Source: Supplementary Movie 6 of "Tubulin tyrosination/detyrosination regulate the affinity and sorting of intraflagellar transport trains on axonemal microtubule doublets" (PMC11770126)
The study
The authors ask whether tubulin tyrosination and detyrosination play a role in the traffic of intraflagellar transport (IFT) trains in cilia of the green alga Chlamydomonas reinhardtii. They built an assay in which living cells lie over microtubules polymerised in vitro on a coverslip, in ATP-containing buffer, and a micropipette delivers a tiny dose of detergent (1% Igepal CA-630) to demembranate the cilia and release their contents.

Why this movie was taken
It is a control for that assay, using a strain with a labelled non-IFT ciliary protein. Cells are pf14::RSP3-NeonGreen (RSP3, yellow); TAMRA-labelled microtubules, not polarity marked, are cyan. In a related movie the authors attribute cyan cell bodies to autofluorescence; this is not stated here. Single TIRF view, 40 ms per frame, 66 frames. The printed clock runs from -0.760 to +1.840 s; zero is presumably the detergent shot, though this is not stated. Scale bar 5 µm.

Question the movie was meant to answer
What happens to the RSP3 signal around the detergent shot, and does any of it land on or move along the microtubules?

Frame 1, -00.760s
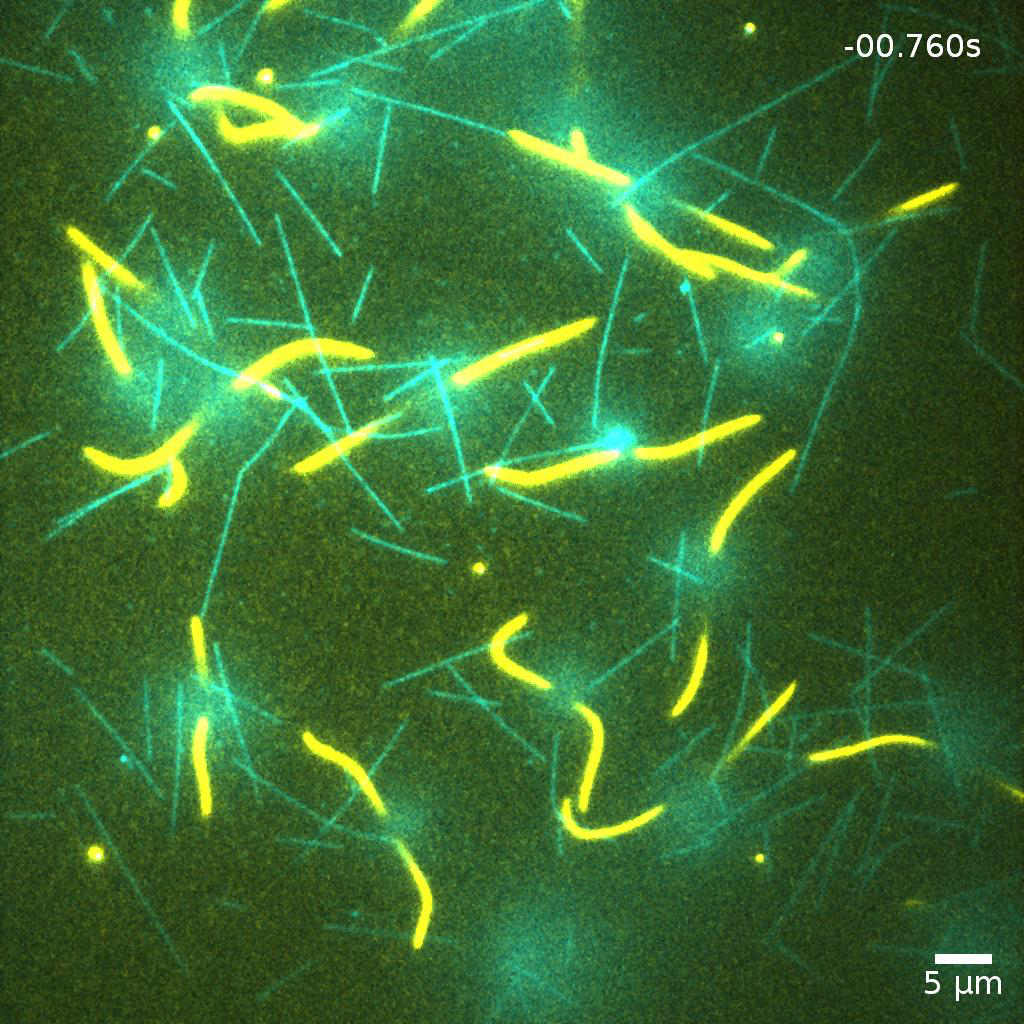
Chlamydomonas cells rest on the coverslip by their paired cilia, above a sparse mesh of TAMRA-labelled microtubules. Each cilium has a microtubule axoneme wrapped in membrane. RSP3 is known from other work to anchor the radial spokes to the axoneme's outer doublets, where they help regulate dynein-driven bending. The pf14 mutant lacks RSP3 and has paralysed cilia, and tagged RSP3 normally restores the spokes. IFT trains, moved by kinesin-2 and dynein, run between the doublets and the membrane, but they are unlabelled here.

Detergent should dissolve the membrane and let soluble contents and trains reach the microtubules below. RSP3 tests specificity: a spoke protein built into the axoneme should stay put, whereas a general spill of sticky ciliary protein would also decorate the microtubules.

For now the cilia appear intact. RSP3-NeonGreen fills them continuously over roughly 10–13 µm, as expected if spokes line most of the axoneme, and several pairs diverge from diffuse patches that are probably out-of-focus, autofluorescent cell bodies. Where cilia cross microtubules the signals merely overlap, and the exposed microtubules carry no obvious RSP3. A few isolated RSP3-channel spots were already present, perhaps shed ciliary material, so they cannot be counted later as release. One frame cannot show whether the cilia are moving.

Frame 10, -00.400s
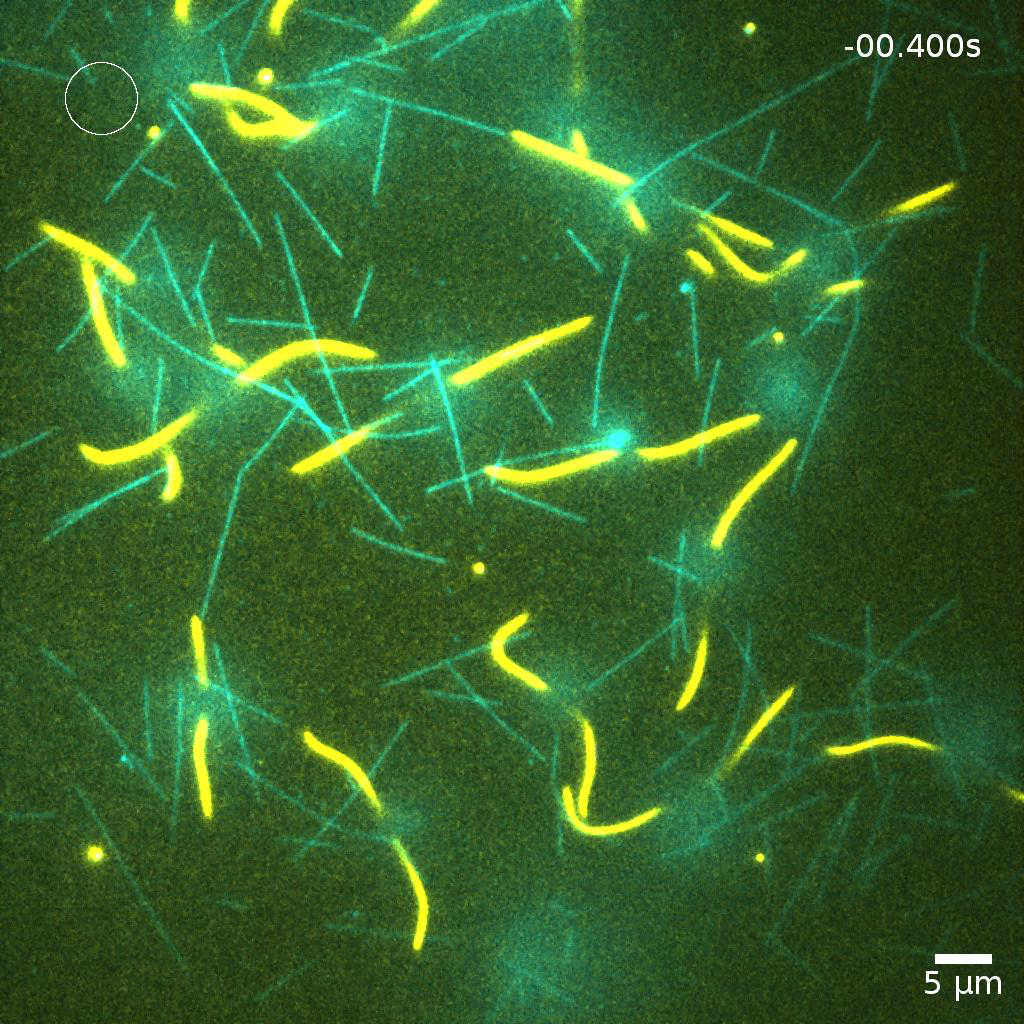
The cilia are still intact and at least one cell is beating, so the tagged RSP3 has probably restored working spokes in the paralysed pf14 background. In the crowded group at the upper right, RSP3-labelled segments bend, vanish and reappear within 40–80 ms, while a diffuse cell body shifts about 5 µm. TIRF lights only the part of a cilium near the glass, so these gaps are probably beating cilia leaving that layer, not axonemes breaking. Chlamydomonas cilia are known to beat at roughly 50 Hz, so single strokes are not resolved.

Most other cilia barely move, probably held by adhesion to the glass. A few shift by 1–2 µm, faster than typical IFT-driven gliding, so cell movement probably drags them, and a short RSP3 segment touches down in the left-hand group at -0.40 s. One of two crossed microtubules disappears, probably because it was loosely held.

RSP3 has not visibly joined the microtubules. The circle that appears at -0.48 s is the authors' sign for the detergent shot, marking when it is delivered rather than where. Delivery has therefore probably begun, but the restless cell was already moving from the first frames, so its beating is not a response to detergent.

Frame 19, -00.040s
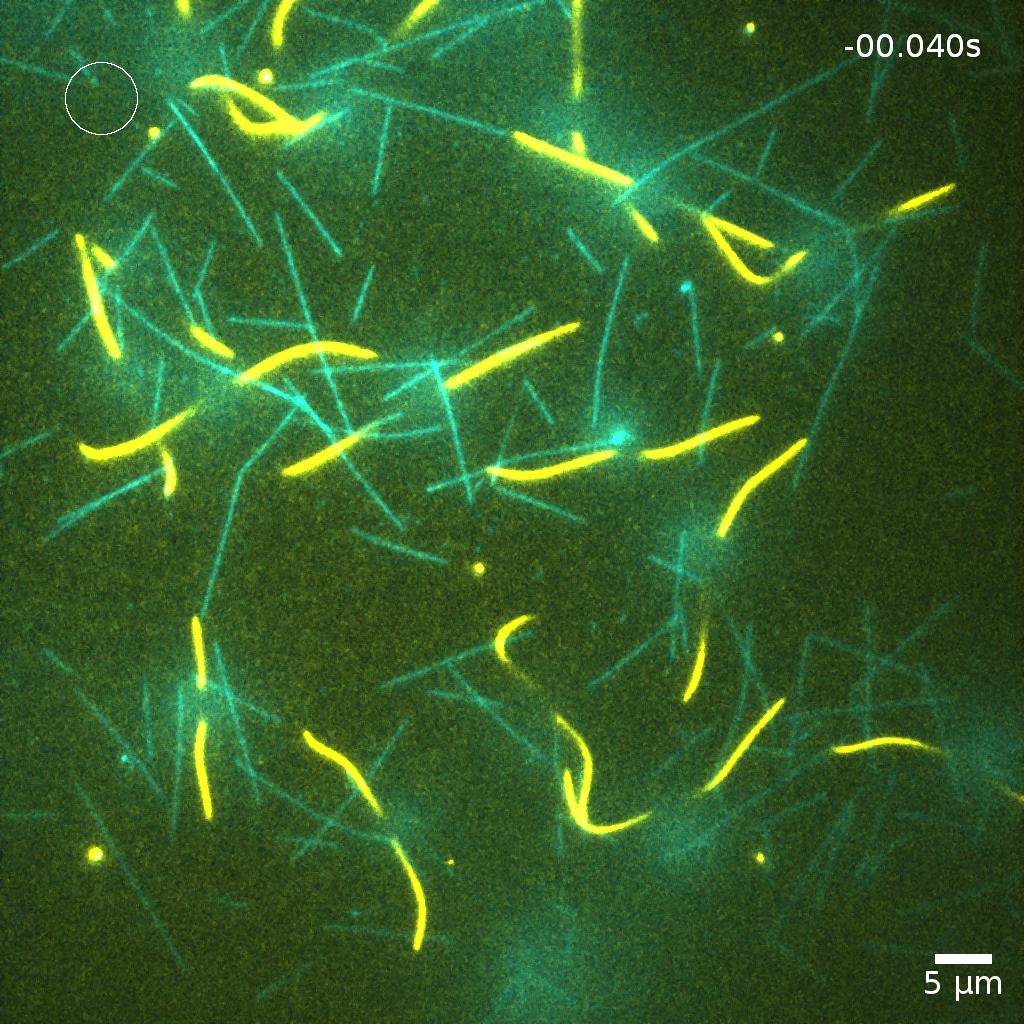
The cells are still intact and motile while the shot is being delivered, and the restless cell at the upper right now appears to leave. Its diffuse body jumps roughly 11 µm within 40 ms at about -0.20 s, some 270 µm/s, faster than the 100–200 µm/s usual for steady Chlamydomonas swimming, so this is probably a single strong stroke or a release from the glass. Short RSP3 segments come and go beside it, then body and segments leave the evanescent field, while neighbouring cilia remain. The cell was already jerking back and forth before the shot, which supports real ciliary beating, although flow from the pipette could have helped it away.

In the pair at the far left, one cilium bends progressively over about 200 ms, then largely vanishes within 40 ms while its partner stays. It probably peeled off the glass: abrupt loss of the signal without scattered RSP3 fits lifting better than disassembly. Part of the hook-shaped cilium near the centre fades similarly.

Most axonemes remain continuous but look steadily thinner, a trend that began before the circle appeared and so probably reflects bleaching rather than detergent. A tiny RSP3 spot appears among the lower cells in the last frame, while their cilia are still in place, so it is not clearly released from them. The microtubules still carry no clear RSP3.

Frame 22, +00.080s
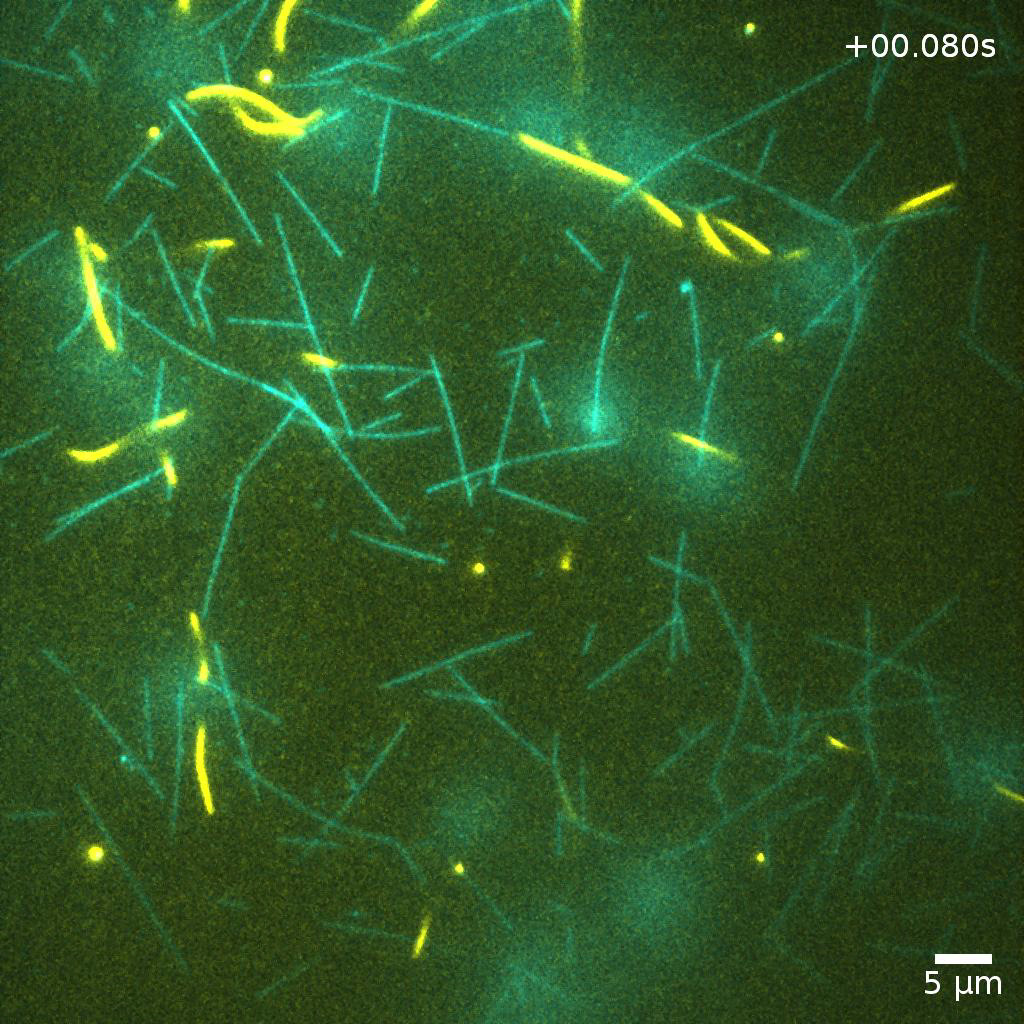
Just after zero, cilia in the central and lower parts of the group lose contact with the glass, probably because the detergent pulse both pushes on the cells and starts to dissolve the membrane that adheres to it. At zero RSP3 segments there shorten or vanish; by 80 ms most are gone, some having first bent sharply. Several diffuse bodies shift too, one by about 7 µm in roughly 40–80 ms. This fits whole cilia moving out of the evanescent field; axonemes dissolving in place should leave fading, stationary tracks. Reactivated beating or an escape response could contribute, and membrane loss itself is not visible. Cilia at the upper left and top mostly stay, so the effect does not reach all cells at once.

The uncovered microtubules carry no RSP3 along their length. The one new RSP3 spot, among the lower cells, brightens as it settles by about 0.4 µm, and a faint microtubule comes down with it, attached to the spot by one end. A spot and filament landing together suggest a particle already stuck to a drifting microtubule, though release from a cilium cannot be excluded. The older spots, including the one in the centre, have not moved.

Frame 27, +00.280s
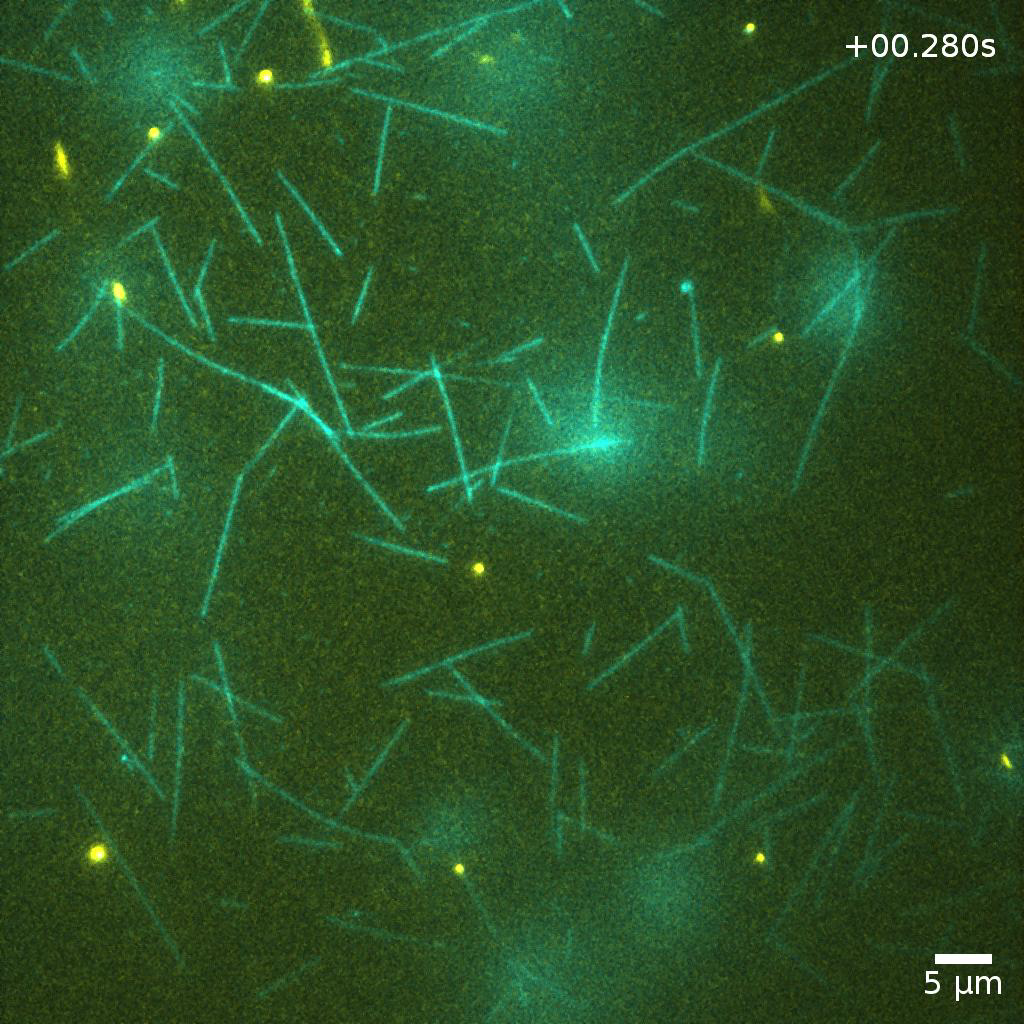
The remaining axonemes are now leaving the glass, and the response has spread from the central and lower cells to the upper ones over about 200 ms, as expected if the pulse reaches them later. The long cilium at top centre loses its RSP3 signal in the middle first, leaving two spots several micrometres apart that vanish by 240 ms. Such a sequence suits an axoneme arching off the surface better than spoke protein leaching out along its length. The left-hand cilium shifts and shortens to compact spots.

Microtubules and several older RSP3 spots stay sharp and in place, so defocus is not the cause. Several cell bodies also remain, and one near the centre moves closer to the glass. Their cilia may be lifted, beating or shed (detergent can trigger deciliation in Chlamydomonas), and these frames cannot separate the options.

The newly uncovered microtubules carry no RSP3 tracks. One remnant overlaps microtubule ends at the left, but only in the last two frames, too briefly to call binding.

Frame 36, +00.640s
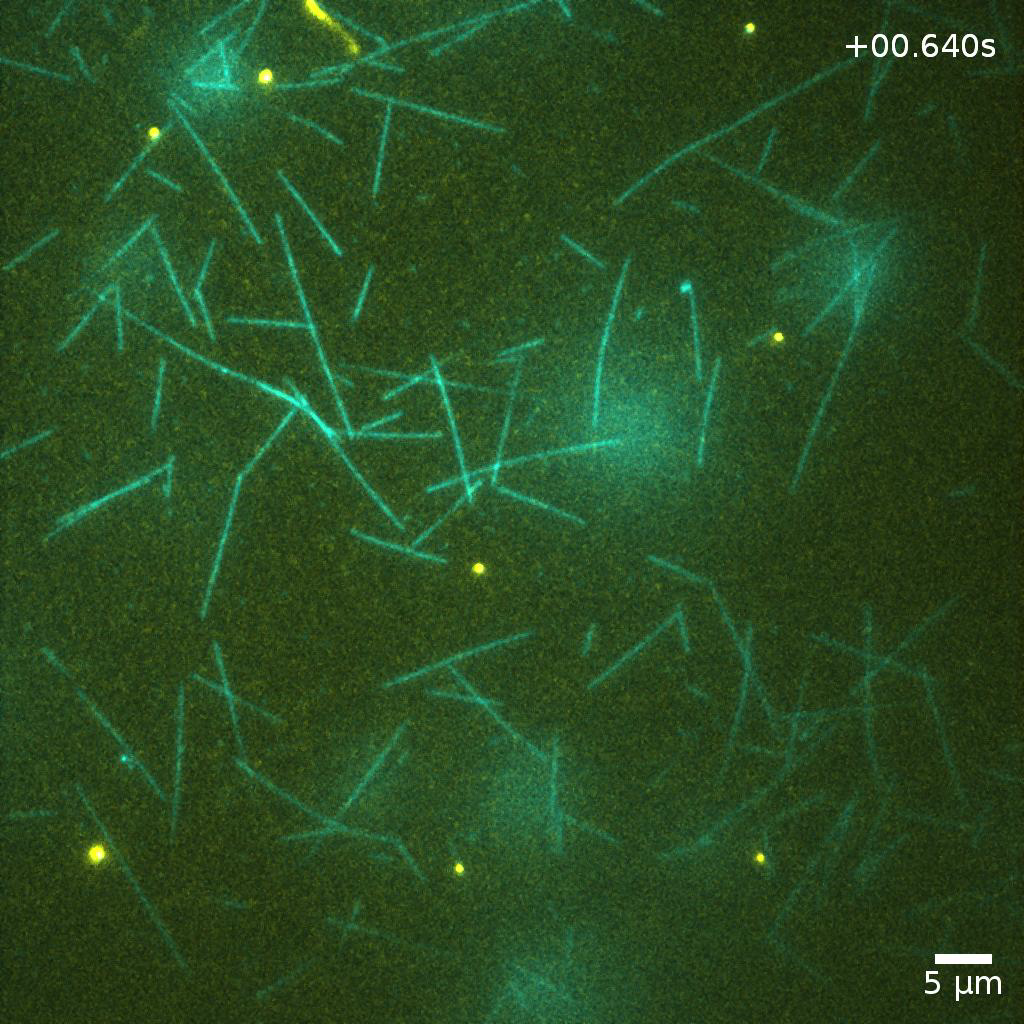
Many cells and axonemes are still moving, and RSP3 remains on the cilia that come back to the glass, so the earlier disappearances were probably lifting rather than spoke protein leaching out. A curved, bright segment about 6 µm long appears among the lower cells at 400 ms and is gone by 440 ms, and short segments appear at two other places at 520 ms. The right-hand cell body jumps back and forth by 6–7 µm between successive frames 40 ms apart, changing direction repeatedly, which suggests active beating more than steady flow. ATP in the buffer could also power demembranated axonemes, so motility does not prove intact membranes. The axoneme at the top edge stays in view while swinging and brightening.

The left-hand remnant jumps about 4 µm, to the end of another microtubule, between 280 and 320 ms, some fifty times faster than IFT, then stays there and fades by 480 ms. It is probably a ciliary tip touching the glass rather than RSP3 bound to the lattice. Persistent RSP3 spots, including those touching microtubules, do not move; transport at a typical IFT speed of about 2 µm/s would have covered roughly 0.7 µm. A few microtubules rotate or land, without RSP3.

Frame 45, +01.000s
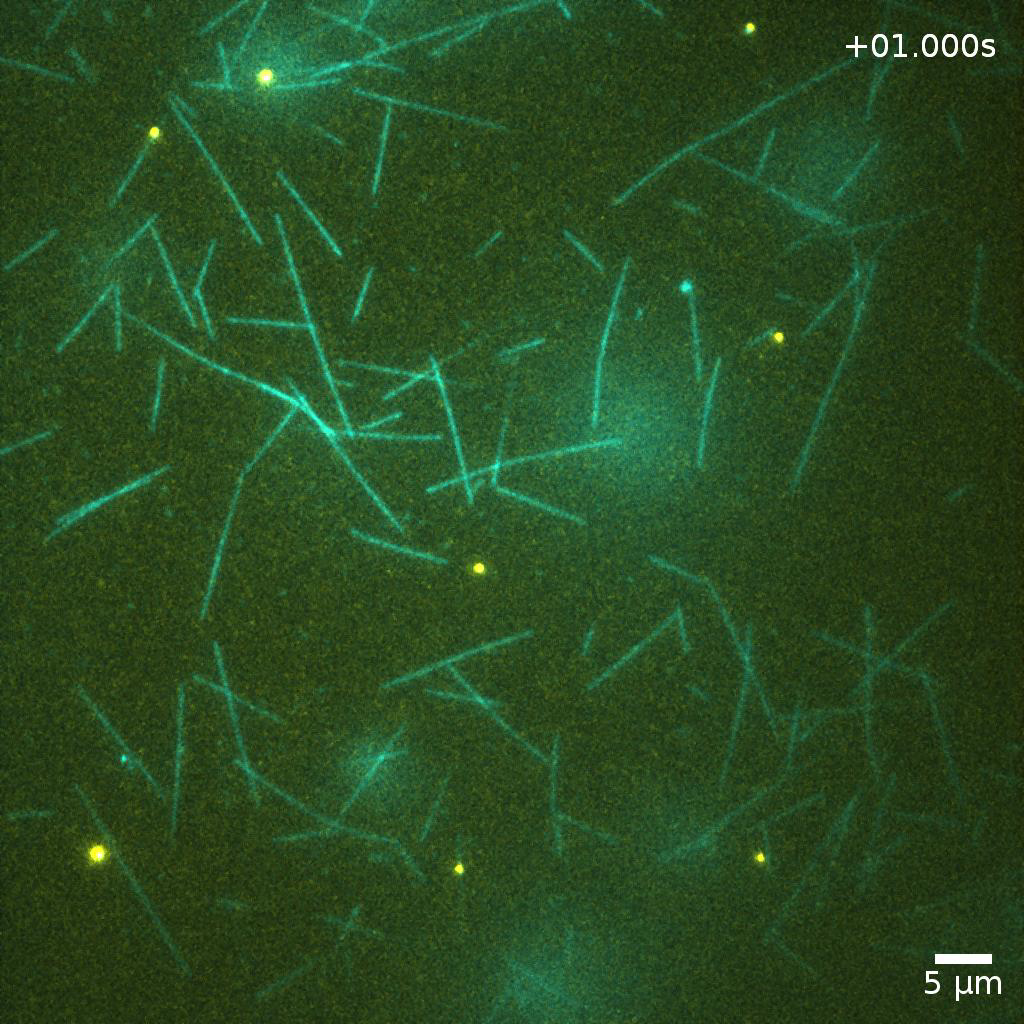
The last extended axoneme in view now leaves the glass, still carrying RSP3 until it goes. At the top edge it changes angle, with a second segment showing some 10 µm away from 760 to 840 ms, possibly its partner; it fades at 920 ms, leaves a brief spot at 960 ms and is gone by 1 s. This again suggests lifting rather than spoke protein dissolving away.

The cells keep moving. The right-hand body swings by about 4–9 µm between successive frames until 840 ms, then drifts more slowly, about 6 µm in 160 ms, while dimming. Its cilia may have stopped driving it, or it may be leaving the surface; the frame rate is too slow to resolve beating. Other bodies disappear or return near the top and among the lower cells.

RSP3 now remains only in compact, stationary spots. All but one were there before the shot, and since zero they have moved less than 0.1 µm, when typical IFT transport would cover about 2 µm. The microtubules gain no RSP3 tracks, although some shift, land or detach. Membrane removal itself remains unconfirmed here.

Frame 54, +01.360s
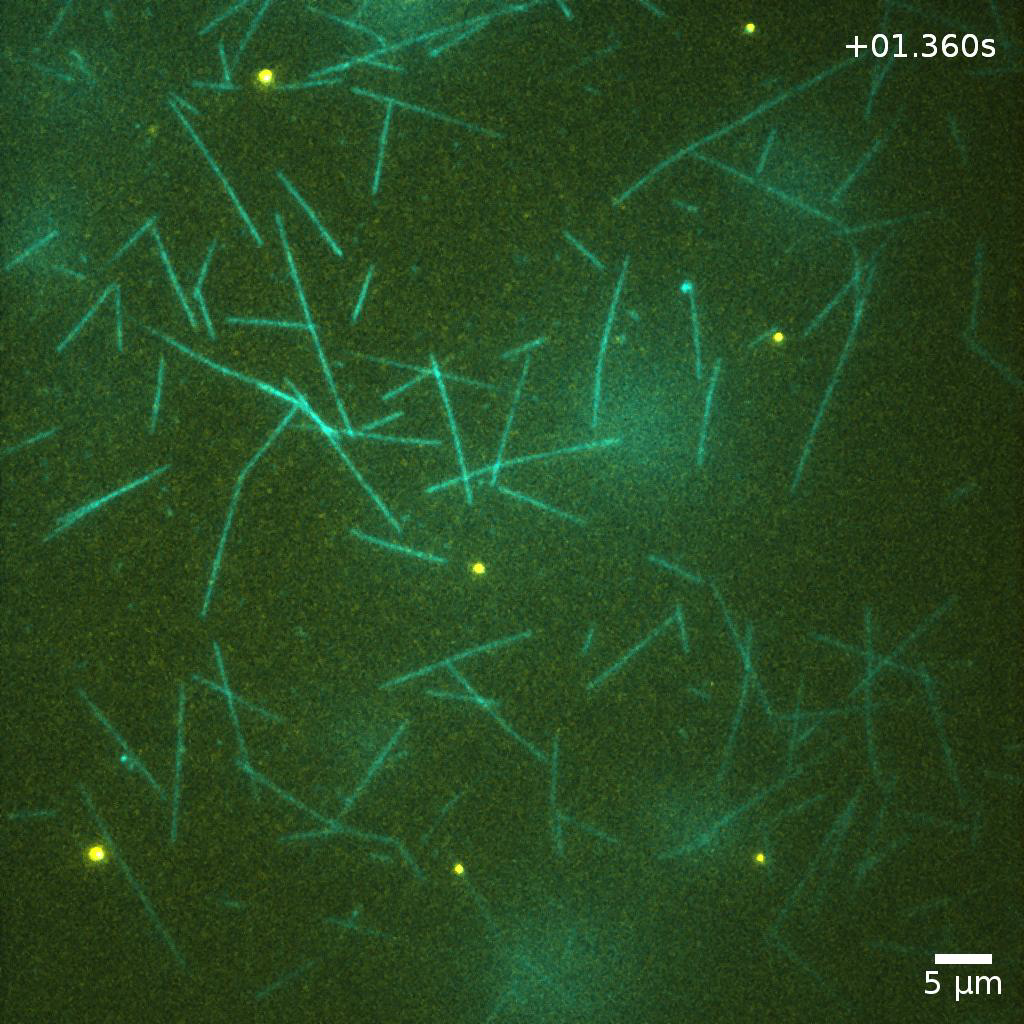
Two cells probably bring ciliary tips or other short stretches of axoneme down to the glass and lift them away again, so RSP3 is still on ciliary structures more than 1 s after zero. At the top edge a segment about 4 µm long shows in a single frame at 1.04 s beside a diffuse body. At the left a compact, slightly elongated RSP3 signal appears faintly at 1.04 s and brightly at 1.08 s, beside a diffuse cell body and at the spot where an earlier remnant faded. It shifts about 1.5 µm in 80 ms, dims, brightens again and is gone by 1.28 s. Although it overlaps a microtubule end, its jump is several times faster than typical IFT and its brightness rises and falls, which fits a moving cilium better than released protein walking along the lattice.

Nearby, the long-standing RSP3 spot at another microtubule's end holds steady until 1.32 s and is almost gone one frame later, just after that microtubule itself disappears. So sudden a loss fits detachment better than bleaching: the filament came off the glass and the spot followed.

Several cell bodies still drift or lift away. The remaining RSP3 spots stay put, and no microtubule gains a track.

